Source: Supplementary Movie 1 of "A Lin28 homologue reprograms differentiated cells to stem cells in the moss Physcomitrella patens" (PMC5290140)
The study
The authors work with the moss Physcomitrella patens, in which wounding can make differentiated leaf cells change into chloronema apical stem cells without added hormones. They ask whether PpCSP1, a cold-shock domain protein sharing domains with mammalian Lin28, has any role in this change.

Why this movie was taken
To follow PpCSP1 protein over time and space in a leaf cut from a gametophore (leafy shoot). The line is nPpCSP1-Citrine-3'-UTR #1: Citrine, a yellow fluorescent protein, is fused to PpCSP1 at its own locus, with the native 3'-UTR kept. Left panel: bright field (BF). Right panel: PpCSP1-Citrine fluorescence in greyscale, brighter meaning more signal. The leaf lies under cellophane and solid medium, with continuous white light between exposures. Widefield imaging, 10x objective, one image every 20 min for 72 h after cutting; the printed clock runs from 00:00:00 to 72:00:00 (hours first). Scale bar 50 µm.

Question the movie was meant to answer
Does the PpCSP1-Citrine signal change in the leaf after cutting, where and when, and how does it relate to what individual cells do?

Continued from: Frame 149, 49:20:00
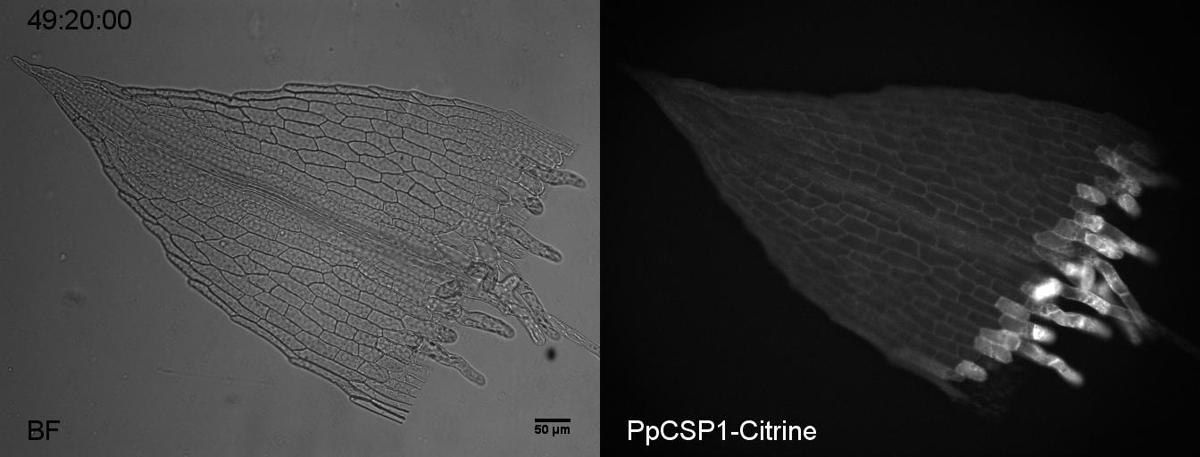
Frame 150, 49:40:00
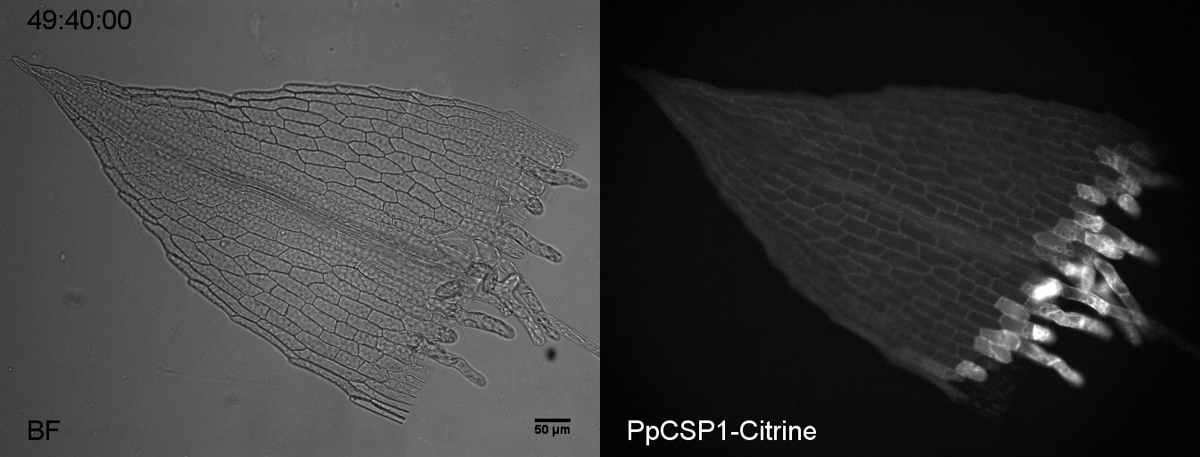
The converted edge cells show no new step in these 20 minutes. Any tip advance is at most a few micrometres, near the resolution limit, as expected at their recent pace, and no further edge cell breaks out. The oblique PpCSP1-Citrine boundary in the outgrowth nearest the lower margin stays in place, adding a little support for a new cross-wall over a passing cytoplasmic rearrangement.

The interior cells remain differentiated. Their walls keep the same network, with no new partitions or bulges, and their chloroplasts only jostle; the slight change in wall contrast and grain across the blade is best read as focus. PpCSP1 stays low in these cells and high in the responding edge cells, without a resolvable change in either. More than two days after cutting, both the protein response and conversion therefore remain confined to cells at or just behind the wound, so neither appears to be spreading through the blade.

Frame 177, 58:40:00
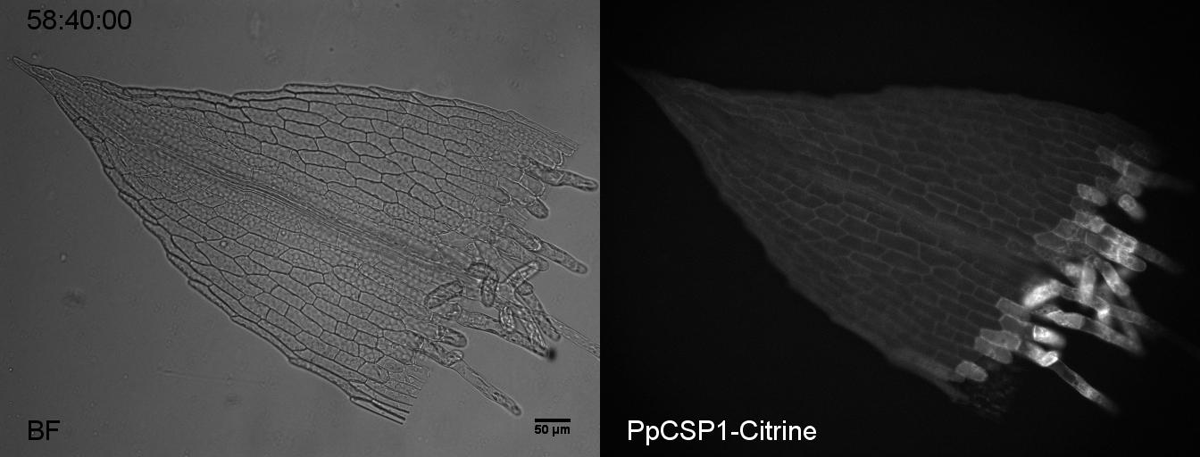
The converted edge cells continue tip growth, and the regenerating filaments now branch. On the long filament below the midrib, a rounded bud emerges just behind a sharp PpCSP1 boundary from about 50 h. PpCSP1-Citrine there roughly doubles to a compact patch by 52 to 54 h and then wanes as the bud lengthens. The upper neighbour pushes out a similar bulge just behind its cross-wall, and the branch beside the stalled filament keeps extending. A bud just behind a wall is where moss filaments usually branch, so the first regenerated cells are probably already founding new apical cells.

The outgrowth nearest the lower margin gains roughly 65 µm. Beyond its oblique boundary PpCSP1 fades along the shank, while the base brightens and swells from about 57 h. Vacuole expansion and growth probably dilute or displace the cytoplasmic protein in distal cells, although turnover or defocus could contribute. The long outgrowth below it toward the midrib gains about as much.

On the upper flank, one filament gains about 35 µm and forms a lasting step between bright base and dim tip cell. Its bright neighbour pushes out a blunt tip, then shows a compact patch near 58 h and a transverse line by 58 h 40 min, as expected of a division. The brightest compact cell near the midrib dims and looks longer. Interior cells stay dim and unconverted.

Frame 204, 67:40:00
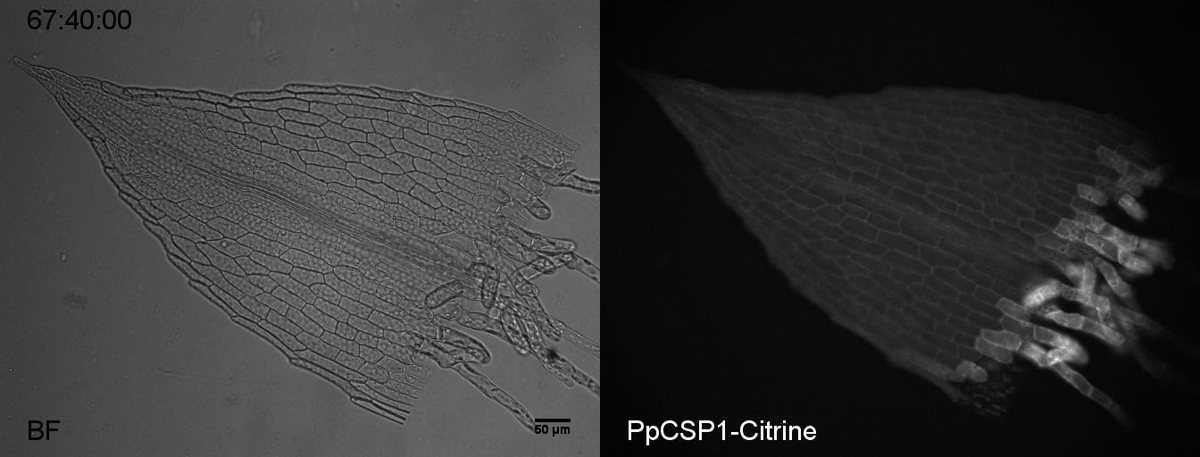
Converted edge cells are still building and branching filaments, but PpCSP1 has passed its peak in many of them. PpCSP1-Citrine fades in bright cells on both flanks, while the interior falls only by a few per cent, which argues against a general illumination change. Edge cells that never left the leaf plane fade by roughly 10 to 20 %, so dilution by growth cannot be the whole cause; reduced synthesis, turnover or bleaching must contribute. At the base of the outgrowth nearest the lower margin, the signal peaks near 60 h, when a short bulge forms there, and then declines.

On the upper flank, PpCSP1 concentrates near 60 h at the distal end of a filament's bright base. That end then pushes out beside the older shank as a new tip, gaining about 50 µm by 67 h 40 min, with a transverse boundary behind it. This is probably a side branch founded by the cell behind the first cross-wall. A new line also crosses the lower-margin filament's shank late in the interval, which fits another division.

That lower-margin filament has slowed, gaining about 35 µm; the compact cell beside it elongates similarly, mostly after 63 h. Several other tips leave the field. No interior cell converts.

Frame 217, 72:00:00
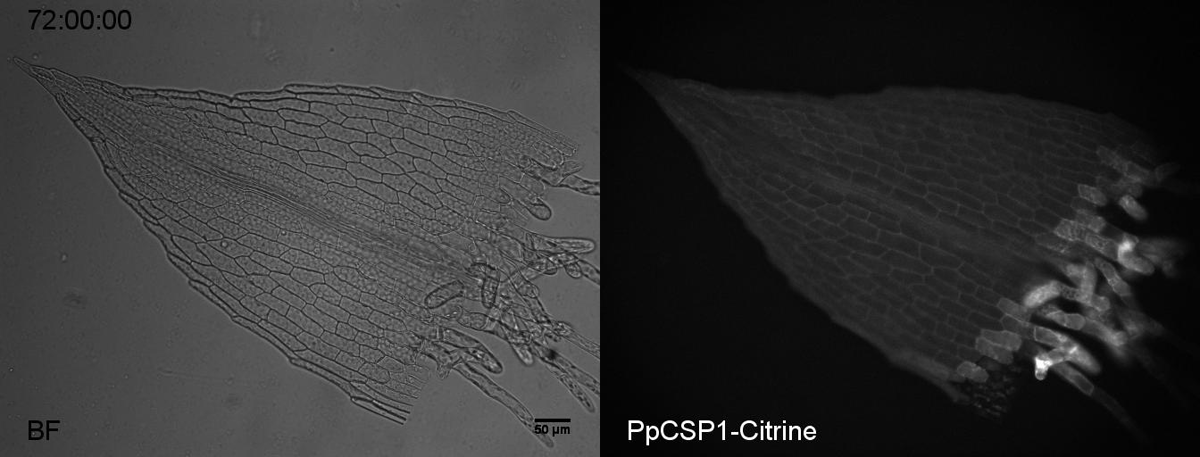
The regenerating edge cells are still adding growing tips, and PpCSP1 again becomes locally concentrated at them. On the lower flank, the base of the outgrowth nearest the lower margin bulges sideways toward that margin from about 68 h, then pushes out roughly 20 µm. PpCSP1-Citrine first fills this bulge moderately, brightens sharply at its foot between 70 h 40 min and 71 h 40 min, and is cut by a sharp line at 72 h. This is probably a side-branch initial being walled off, with cytoplasm gathered for division, though new synthesis or an overlapping neighbour could contribute. Farther along the neighbouring bright segment, a patch peaks near 69 h 20 min to 69 h 40 min and leaves a short transverse line, the same sequence. A similar compact patch appears in an outgrowth above the midrib only at the end, too late to interpret.

The lower-margin filament speeds up again, gaining about 35 µm, its distal cell dimming beyond a stable boundary. The upper-flank branch adds about 30 µm. Most other responding cells hold or slowly lose signal. Interior cells remain dim and unconverted at 72 h, so PpCSP1 accumulation precedes and accompanies wound-edge conversion, but this movie cannot show that it drives it.

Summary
In this moss leaf, the cells bordering a cut accumulate PpCSP1, and many then leave the differentiated state and grow out as chloronema-like filaments. At 0 h PpCSP1-Citrine is dim throughout, and by 4 h 40 min there is at most a slight lead in wound-facing cells beside the midrib. A faint rise at 6 h 40 min becomes convincing by 9 h 40 min and strong along most of the cut by 16 h, later including some second-tier cells. The deeper interior stays near baseline, so the response is local to the wound.

The first tip growth starts beside the midrib at about 24 h and is unmistakable by 27 h 20 min. Other edge cells follow at staggered times. From about 42 h, several filaments show a brief compact PpCSP1 patch followed by a lasting transverse line, probably divisions, and from about 47 h bulges behind established walls or stalled tips look like side branches. The strong signal declines after about 40 h, even in edge cells that never elongate, so dilution by growth explains only part of it. No interior cell visibly converts.

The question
Yes: PpCSP1-Citrine rises after cutting, almost only in cells at or just behind the wound. Comparing 0 h with 6 h 40 min shows the faint start; 32 h shows bright edge cells, some protruding, beside a dim interior; 49 h 20 min and 72 h show filaments with continuing, then declining, signal that is locally concentrated at probable divisions and new tips. Accumulation precedes visible outgrowth by many hours and persists through it.

The movie answers where and when clearly, but the relation to cell behaviour only partly. Not every bright cell protrudes, most divisions are inferred, thicker cytoplasm may add signal, and the brightest cells saturate the display after about 24 h. It shows one leaf, without an untagged or loss-of-function control, so it cannot show that PpCSP1 drives conversion. Companion movies suggest how the pattern arises: in one leaf a PpCSP1 promoter reporter rises within 4 to 8 h, before the protein, most strongly at the cut but also in cells behind it. In a fusion line in which the native 3'-UTR is replaced, many interior cells accumulate the protein too. The native 3'-UTR therefore probably helps keep the protein out of the interior.

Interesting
1. Some edge cells accumulate PpCSP1, stay in the leaf plane to 72 h and fade, notably toward the lower margin. Accumulation may mark partial reprogramming that neighbours then halt. In isolated pairs of moss leaf cells, a reprogramming cell inhibits its living neighbour, more along the leaf axis than across it, and the inhibited cell still enlarges its nucleus before it shrinks back (PMC5432521). I am fairly sure of the pattern, though some may be bases of filaments; inhibition in this leaf is a guess. Test: follow PpCSP1 with a nuclear marker in isolated pairs, and ablate the converting cell.

2. Cells beside the midrib lead outgrowth, but early accumulation is almost as strong near the lower margin, so protein level alone does not set the order. Midrib-derived signals, nutrients or local cell properties could set the pace. Confidence is low to moderate, from one leaf; isolated pairs showed no significant bias toward the vein side (PMC5432521). Test: time responses in many leaves, cut to expose or exclude the midrib.

3. After probable divisions, bases stay bright while elongating distal cells dim, and branch sites brighten locally. In a companion movie of growing protonemata of this line, apical cells and branch initials are likewise bright and older shanks dim. PpCSP1 may be renewed at new tips, or cytoplasm may simply be redistributed. The pattern is clear; renewal is uncertain. Test: confocal ratio imaging against a cytoplasmic reference, a photoconvertible fusion to separate old from new protein, and a wall stain to confirm divisions.

